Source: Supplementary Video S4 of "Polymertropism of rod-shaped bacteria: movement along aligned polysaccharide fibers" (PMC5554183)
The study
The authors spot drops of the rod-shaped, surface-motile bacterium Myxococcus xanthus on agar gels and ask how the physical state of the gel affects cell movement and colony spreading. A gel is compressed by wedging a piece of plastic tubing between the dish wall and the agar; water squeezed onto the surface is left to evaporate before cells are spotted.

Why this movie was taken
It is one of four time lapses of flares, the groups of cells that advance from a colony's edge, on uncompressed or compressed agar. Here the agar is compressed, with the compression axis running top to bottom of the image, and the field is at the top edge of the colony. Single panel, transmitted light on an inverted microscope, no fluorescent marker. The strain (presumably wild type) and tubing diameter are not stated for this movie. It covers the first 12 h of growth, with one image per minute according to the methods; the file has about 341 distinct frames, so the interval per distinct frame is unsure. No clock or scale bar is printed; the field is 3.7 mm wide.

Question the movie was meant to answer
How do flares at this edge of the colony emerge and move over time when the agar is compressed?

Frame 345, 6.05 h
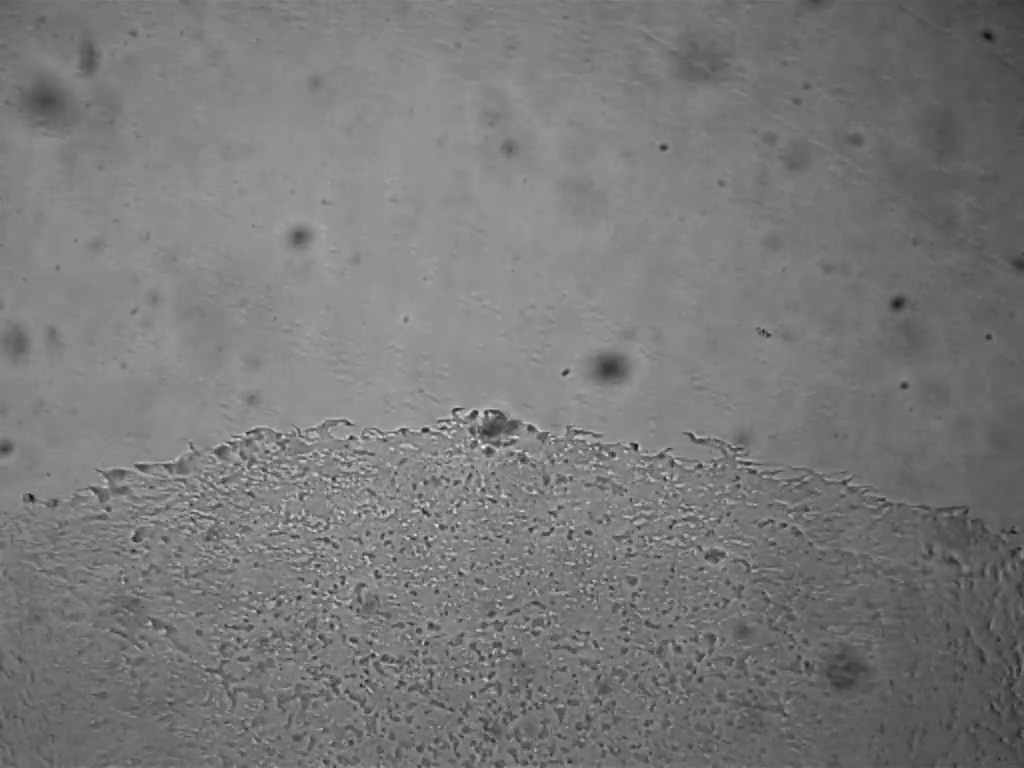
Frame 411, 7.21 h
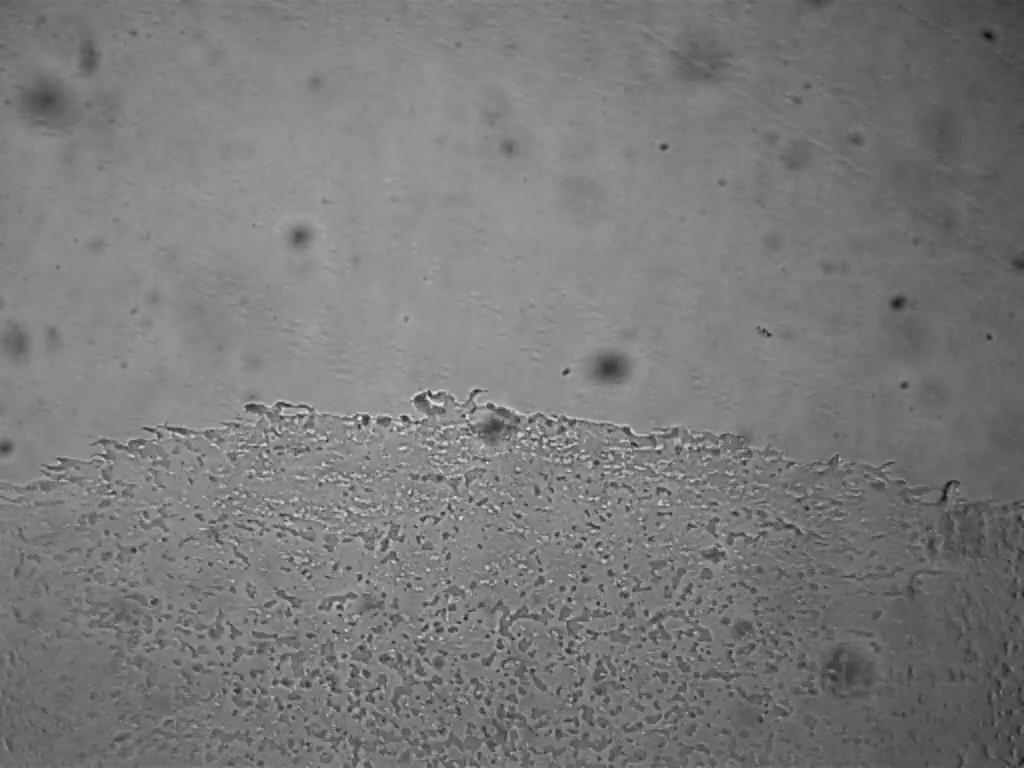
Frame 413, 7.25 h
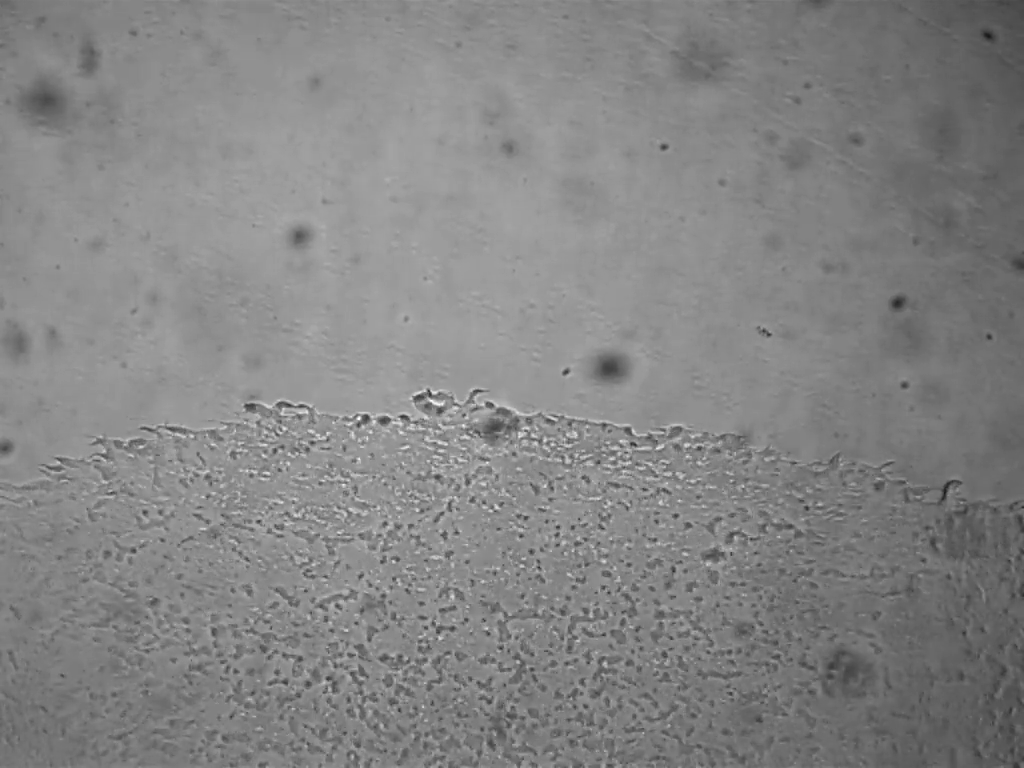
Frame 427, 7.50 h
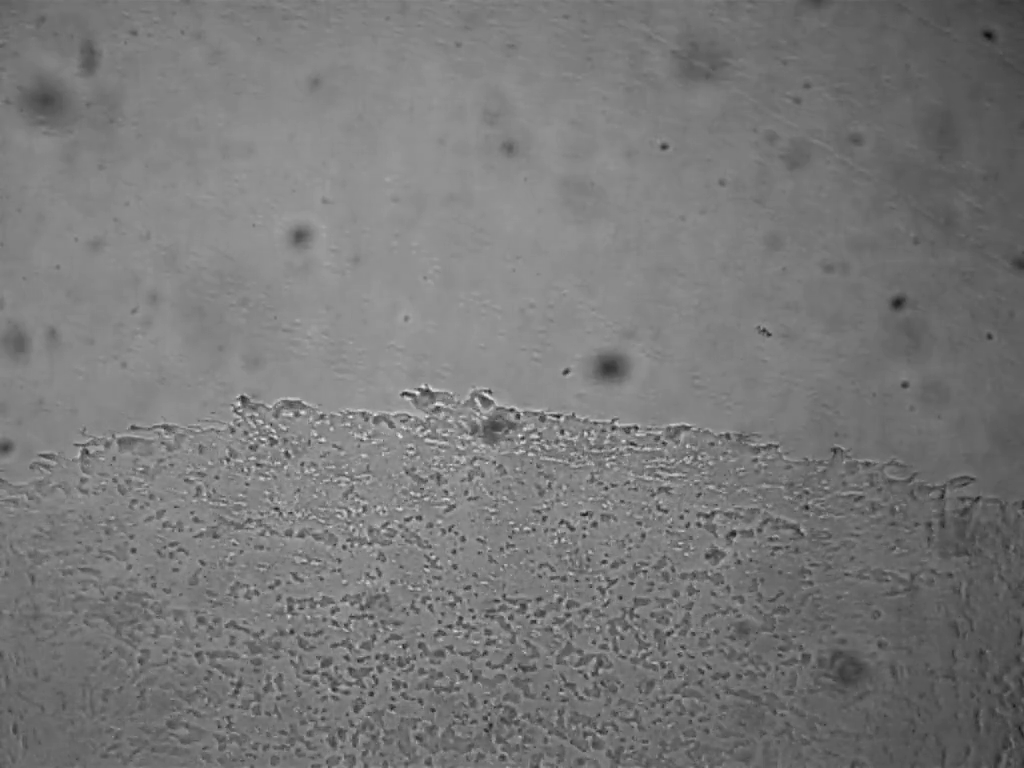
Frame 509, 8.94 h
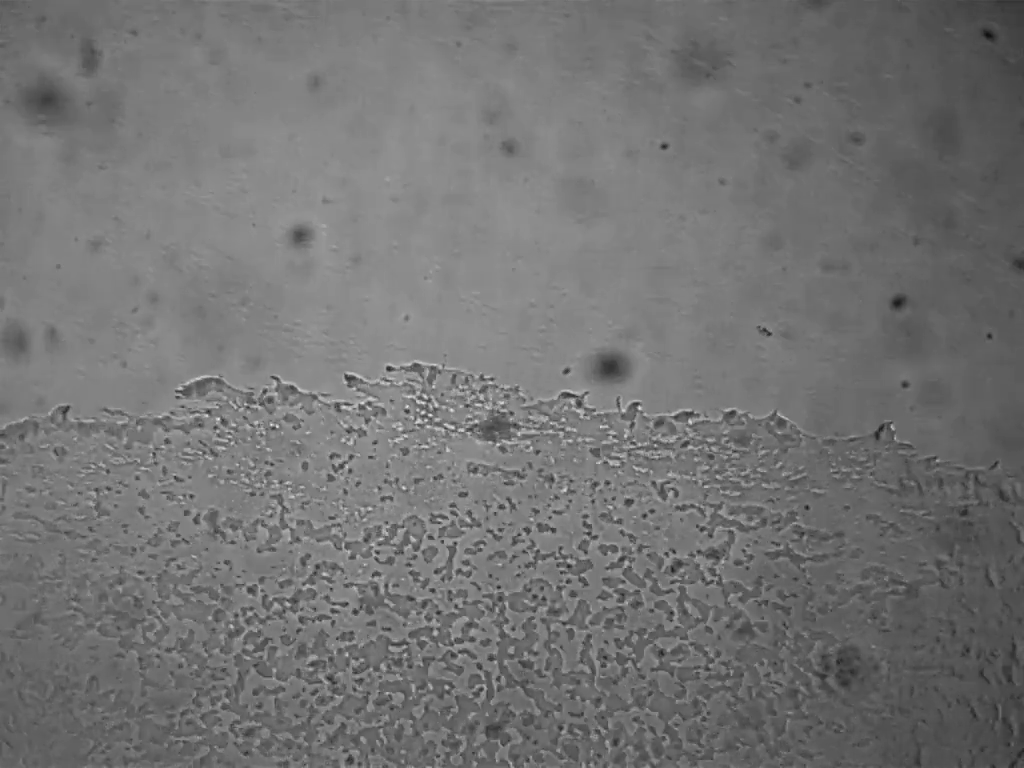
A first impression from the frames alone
Repeated escape, hook, loop and fill cycle builds new layers at the front. Seen: short spurs stand outward, bend into hooks or arches (about 5.5-6.2 h), become open loops around bare agar (about 7.2 h), then fill and slide sideways as lobes (7.5-8.9 h). Inference: the front advances across the favoured axis by discrete outward escapes that are turned and buried, not by steady growth. Hooking could come from leaders turning onto gel-aligned tracks while followers remain attached, or from leaders reversing into the group.

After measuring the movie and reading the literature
Sideways-bending spurs at a colony edge
In one movie on squeezed agar, four closely followed groups of bacteria that poked out of the colony's top edge bent sideways, arched over bare gel and were filled in, but the edge as a whole advanced steadily, and hooks and loops also formed in the one unsqueezed movie examined closely.

What could not be tested comes first: hook rates were not matched between compressed and uncompressed movies, spurs that fail to turn were not counted, compression strength is not given, single cells are not resolved, and there is one colony per condition.

At the top edge of this M. xanthus colony, where outward is the unfavoured direction, four of four sites followed closely do what the first reader saw. A spur stands upright about 20 minutes, its tip bends right, the arm arches over bare agar and the pocket is filled about 68 minutes after the spur appeared. A second begins as a sideways flare, turns outward, then U-turns left and overhangs a slit of bare agar. A third splits into a T and bridges to a neighbouring hook. Small loops form beside the debris. At least eight turned spurs were counted by eye, but only these four sites were followed to filling. Drift is about one pixel in the window.

The direction of these protrusions is what distinguishes the movie. Streaks lie along the front in 73% of oriented pixels in S4, 35% in both uncompressed movies and 25% in S3, where outward is favoured. The bump pattern of S4 decays in 32-82 minutes, lengthening late; that of S2 outlasts the longest lag tested. Hooks and loops are not special to compression: S2 shows a ring over bare agar and a hook closing on its neighbour.

The inference that the edge advances by discrete escapes instead of steady growth is not supported. Mean height rises almost linearly, 55 um/h against 63 in S2. Growth ahead of the local floor is 40-47% of the total, against 49-57% in S2. Three of four event sites gained more than elsewhere and one less, all within the spread of other stretches. In favour of the first reader, single columns are somewhat burstier than in S2 (46% against 38% in the top two bins). Against my own reading, the right half shows no net sideways drift, and a lateral-arrival test found no excess in S4 (13% against 16%).

The source paper already states that rare off-axis flares in this video reorient quickly, and that uncompressed flares turn and merge (legends; Figure 1). Loops that fill with traffic are described for M. xanthus between gel and glass. Left as new is only the detailed form of a known reorientation in one movie. Fibre alignment as the cause is the authors' model and is not tested here.

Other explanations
1. Discrete outward escapes are the main means of advance (first reader), about 10%. For: columns in S4 are somewhat burstier, top 2 of 16 bins 46% of gain against 38% in S2; 3 of 4 event sites gained more than elsewhere (130 v 113, 78 v 60, 54 v 45 um). Against: event A gained less (59 v 87 um), ranks span only 0.19-0.86; mean edge height is almost linear, residual SD 2.8 um; spur-led share in 311-509 is 40-47% in S4 and 49-57% in S2.
2. Flare merging independent of compression as the whole explanation, about 10%. For: S2 hooks and loops. Against: along-front bias only in S4.
3. Debris deflects cells: not general; A, B and C are clear of the dark debris, D is beside it.
4. Leaders reverse rather than turn: U-turns and T-splits fit either; undecidable here.
5. Imaging artefact, under 5%: events are followed through many frames with negligible drift.

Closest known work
Nearest: PMC5554183 (source, opened) reports the quick reorientation of outward flares in this very video.
Next: PMC4881031 (Gloag 2016, opened at passages): M. xanthus between gel and glass; leading single cells 'loop back upon themselves, forming rings of cells that gradually filled over time', and neighbouring rafts merge into a network. Same loop-then-fill motif; differs in being interstitial, uncompressed and without directional bias.
PMC8570273 (opened at passages): flares on 1.0 and 1.5% agar; no hooks, loops or compression in those passages.
PMC2230681 (search abstract only): model with constant swarm expansion rate.
Fontes and Kaiser on compressed agar: known only through the source paper; search did not return it.
Left as new: only the step-by-step form (arch, T-split, closure, fill) of the known reorientation, and its measurement in one movie.

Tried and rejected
Plain texture thresholding failed on bare-agar noise, replaced by background-subtracted texture. One full-movie run gave no output. Two close-up sheets were cropped too low. Arrival-direction analysis gave lateral shares of 13% in S4 and 16% in S2; this went against sideways filling, though halo and mask closing hide small overhangs, and it had no positive control, so it is inconclusive. Enclosed holes were not counted automatically because loop interiors carry bright halos. The segmentation has false spikes at fixed dirt; the share analysis was repeated with median filtering and without the debris columns, with the same outcome. Persistence was measured only in S4 and S2.

